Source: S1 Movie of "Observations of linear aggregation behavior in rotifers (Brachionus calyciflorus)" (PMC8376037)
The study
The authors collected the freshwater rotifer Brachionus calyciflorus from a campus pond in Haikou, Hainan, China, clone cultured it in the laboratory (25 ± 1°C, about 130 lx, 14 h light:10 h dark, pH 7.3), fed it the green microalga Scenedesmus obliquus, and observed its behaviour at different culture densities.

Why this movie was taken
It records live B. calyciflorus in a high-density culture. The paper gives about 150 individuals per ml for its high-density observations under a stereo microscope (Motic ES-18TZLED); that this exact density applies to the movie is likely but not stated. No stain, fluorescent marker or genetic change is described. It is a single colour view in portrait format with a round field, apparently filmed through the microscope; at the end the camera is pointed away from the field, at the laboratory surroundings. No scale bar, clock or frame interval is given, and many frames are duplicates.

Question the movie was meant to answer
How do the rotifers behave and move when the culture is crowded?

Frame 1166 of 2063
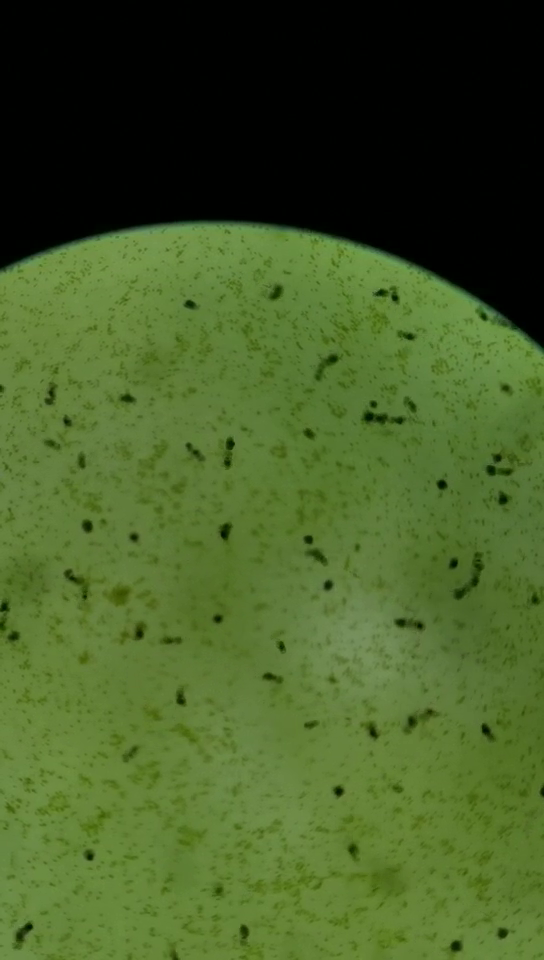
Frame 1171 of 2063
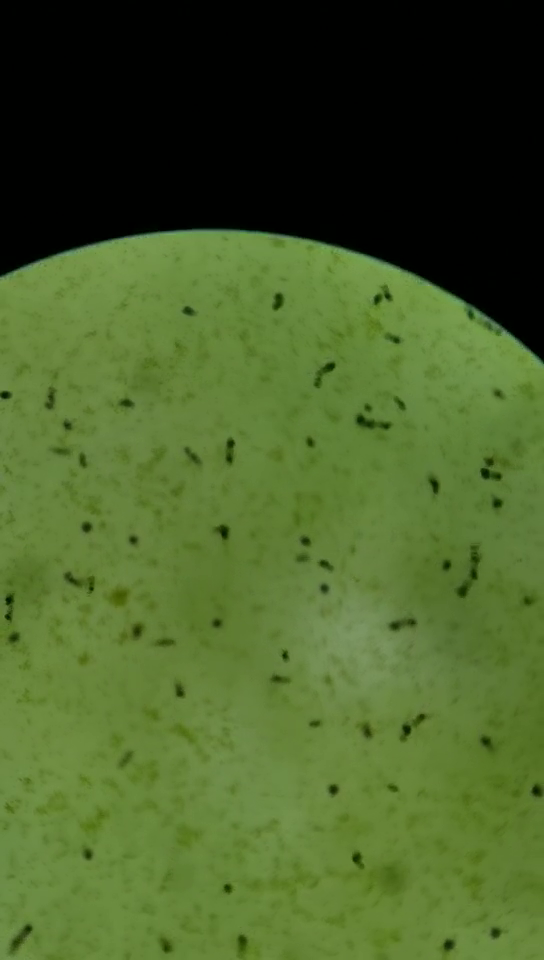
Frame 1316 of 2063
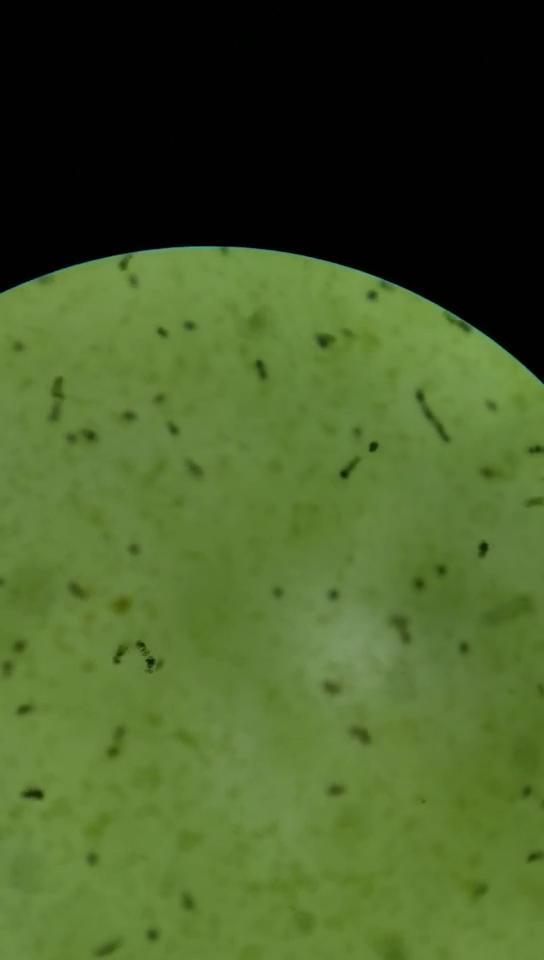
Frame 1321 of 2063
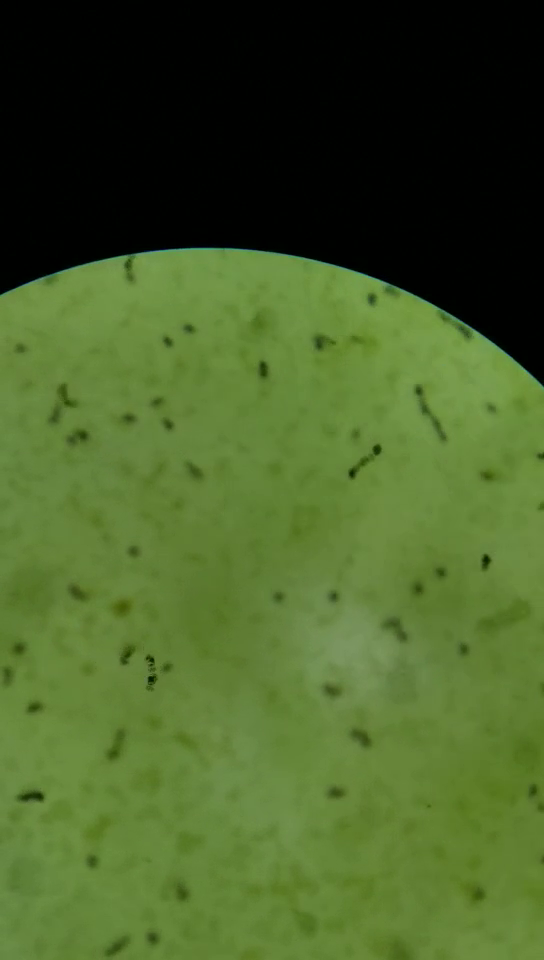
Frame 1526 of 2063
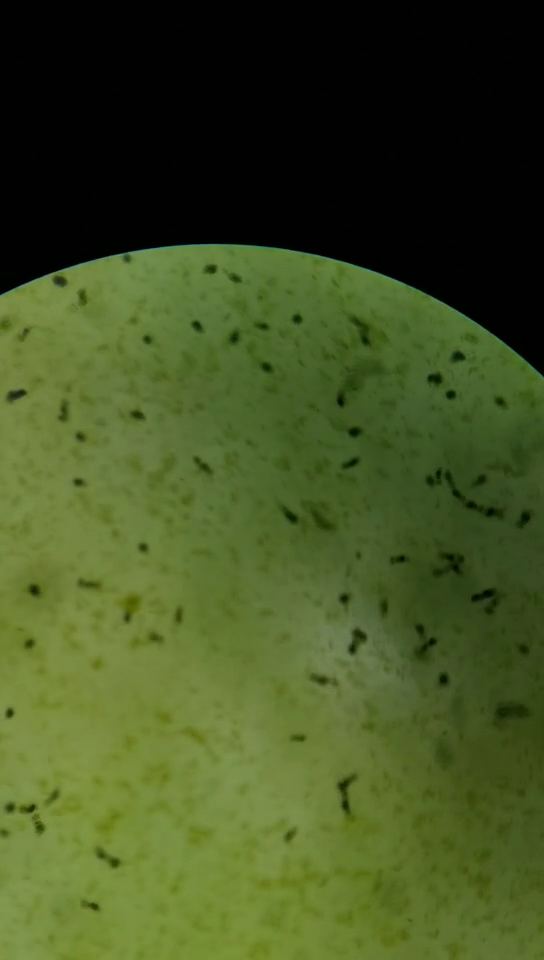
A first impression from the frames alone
A normally solitary rotifer forms flexible end-to-end chains of several animals that swim as one unit. Seen: rows of about four to six beaded bodies slide past stationary algae, bend, straighten and turn without visible gaps. The first covers more than four times its own length by 1166. The second returns to a similar open length after several end-on turns. The blurred third row uncurls and travels about twice its length. Even spacing through turns argues against chance alignment and motion blur. Established: B. calyciflorus usually swims singly and its foot has adhesive pedal glands. Inference: each animal holds a neighbour's body with its foot, making a temporary motile colony. The background does not explain this. Joints are unresolved, and membership is slightly uncertain where chains cross or fold.

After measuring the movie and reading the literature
Crowded rotifers swim linked in short chains
In a crowded culture, three or four normally separate rotifers line up end to end and swim, bend and turn as one chain; this is real in the movie and is the main claim of the paper the movie comes from.

What could not be tested comes first: the joints between animals are too small to see, depth is unknown, and the paper offers no uncrowded movie for comparison. So neither the bond nor its cause is shown here.

The observation itself stands. All three rows the first reader named move as rows; spacing could be measured in two. The first, on the right of the field, can be followed in every kept frame from 1085 to 1241, beside stationary algae. It swings round by about 330 degrees by frame 1205 with its paler end in front. Its length stays near 50 pixels, and its middle and front bodies sit 17 to 20 pixels apart in 14 of 17 frames. Three frames give shorter gaps, down to 11.5 pixels; foreshortening is my reading, not a measurement. In the third row four bodies stay about 20 pixels apart in 10 of 10 frames as it uncurls, along a path I drew by hand. The second row overlaps another object near frames 1273 to 1289, and I do not rely on it.

Unlinked swimmers behave differently. Of 15 close moving pairs, none held its gap within 4 pixels over 28 frames; the median change was 51 pixels. The same comparison inside the first row gives a median of 2 and a maximum of 7.5 pixels. Chance alignment and blur do not explain these rows, and a mother trailing eggs is unlikely, because each unit is as long as an ordinary single object.

One correction: the beads alternate between dark body and paler part, so the first row is probably three rotifers, not four to six.

The interpretation is only partly supported. Head-to-tail linkage is strongly inferred. Foot adhesion is about an even bet: a related rotifer is known for attachment behaviour (a title cited), but sticky mucus or grasping by the head would look the same. 'Colony' claims more than is seen.

None of this is a discovery. The source paper's title and abstract announce linear aggregation; Fig 1 labels a chain of four, Fig 2 draws the arrangement, Tables 1 and 2 count and time the groups, and the caption says the movie shows them. The first reader rediscovered why the movie was made. The paper carries a 2025 Expression of Concern that I could not open, so its density results need care. My searches of open papers' titles and abstracts found no independent report of rotifer chains. What remains is the joint itself, which needs high magnification and fixed chains.

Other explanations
1. Chance alignment of independent swimmers, <2%. For: crowded field, lines of sight overlap. Against: 0 of 15 close moving pairs kept their gap within 4 px, while chain 1 varied by at most 7.5 px and chain 3 gaps stayed at 19-21 px (10th-90th percentile). 
2. Motion blur or duplicated frames, <1%. For: chain 3 is out of focus. Against: chain 1 is in focus beside sharp stationary algae; no duplicates among kept frames. 
3. One female trailing eggs, about 3% for these rows. For: some beads are egg-sized; the paper puts eggs on the last animal. Against: three or four units about 19-20 px apart, each as long as a usual single object (median 14, 75th percentile 18 px). Two-bead objects elsewhere may well be egg-bearing females. 
4. Close single-file following without contact, about 4%. For: joints unresolved. Against: spacing of about one body length held through sharp bends, no visible gaps. 
5. Linked, but by passive stickiness (mucus, algae) or by the corona grasping, rather than by the foot: about 45%, a rival to the mechanism only. For: dense algae; nothing resolves the bond. Against passive clumping: end-to-end order. 
6. Another Brachionus, or a mixed culture, about 10%. For: identity cannot be checked at this magnification, and B. rubens is known for attachment behaviour (cited title). Against: clonal culture, and the authors report no chains in B. rubens or eight other species.

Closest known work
PMC8376037, opened: same phenomenon, same movie. Left as new: only a spacing and heading measurement on two rows; no new phenomenon. 
PMC12151374, Expression of Concern on it: tried, not available. 
PMC9404713, passages opened: tracked swimming of B. calyciflorus; found no speed difference among 1, 5, 8 and 20 animals per 1 ml well, and the passages read mention no chains. This is below the densities where the source paper finds chains common. Its reference list includes Gilbert 2019, 'Attachment behavior in the rotifer Brachionus rubens' (title only seen): attachment in a relative, which makes foot attachment plausible. 
PMC6797724, passages opened: single-file clusters of fossil trilobites held by spine contact; same geometry, but sea-floor arthropods and fossils. 
Searches 13-16, 18, 19, 24 and 25 surfaced no independent report of rotifer chains.

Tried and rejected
An automatic nearest-object tracker lost both chains, so waypoint-guided segmentation replaced it. Chain 2's segmented length varies widely and was not used as support. A joining and parting at about 1273-1289 cannot be told from overlap in depth. Chance alignment, blur and one egg-bearing female were rejected for chains 1 and 3. A rear animal carrying eggs could not be settled: the rearmost dark mass looks largest in many chain 1 frames, but eggs are unresolved. Pairs were not counted, because mothers with eggs look alike.

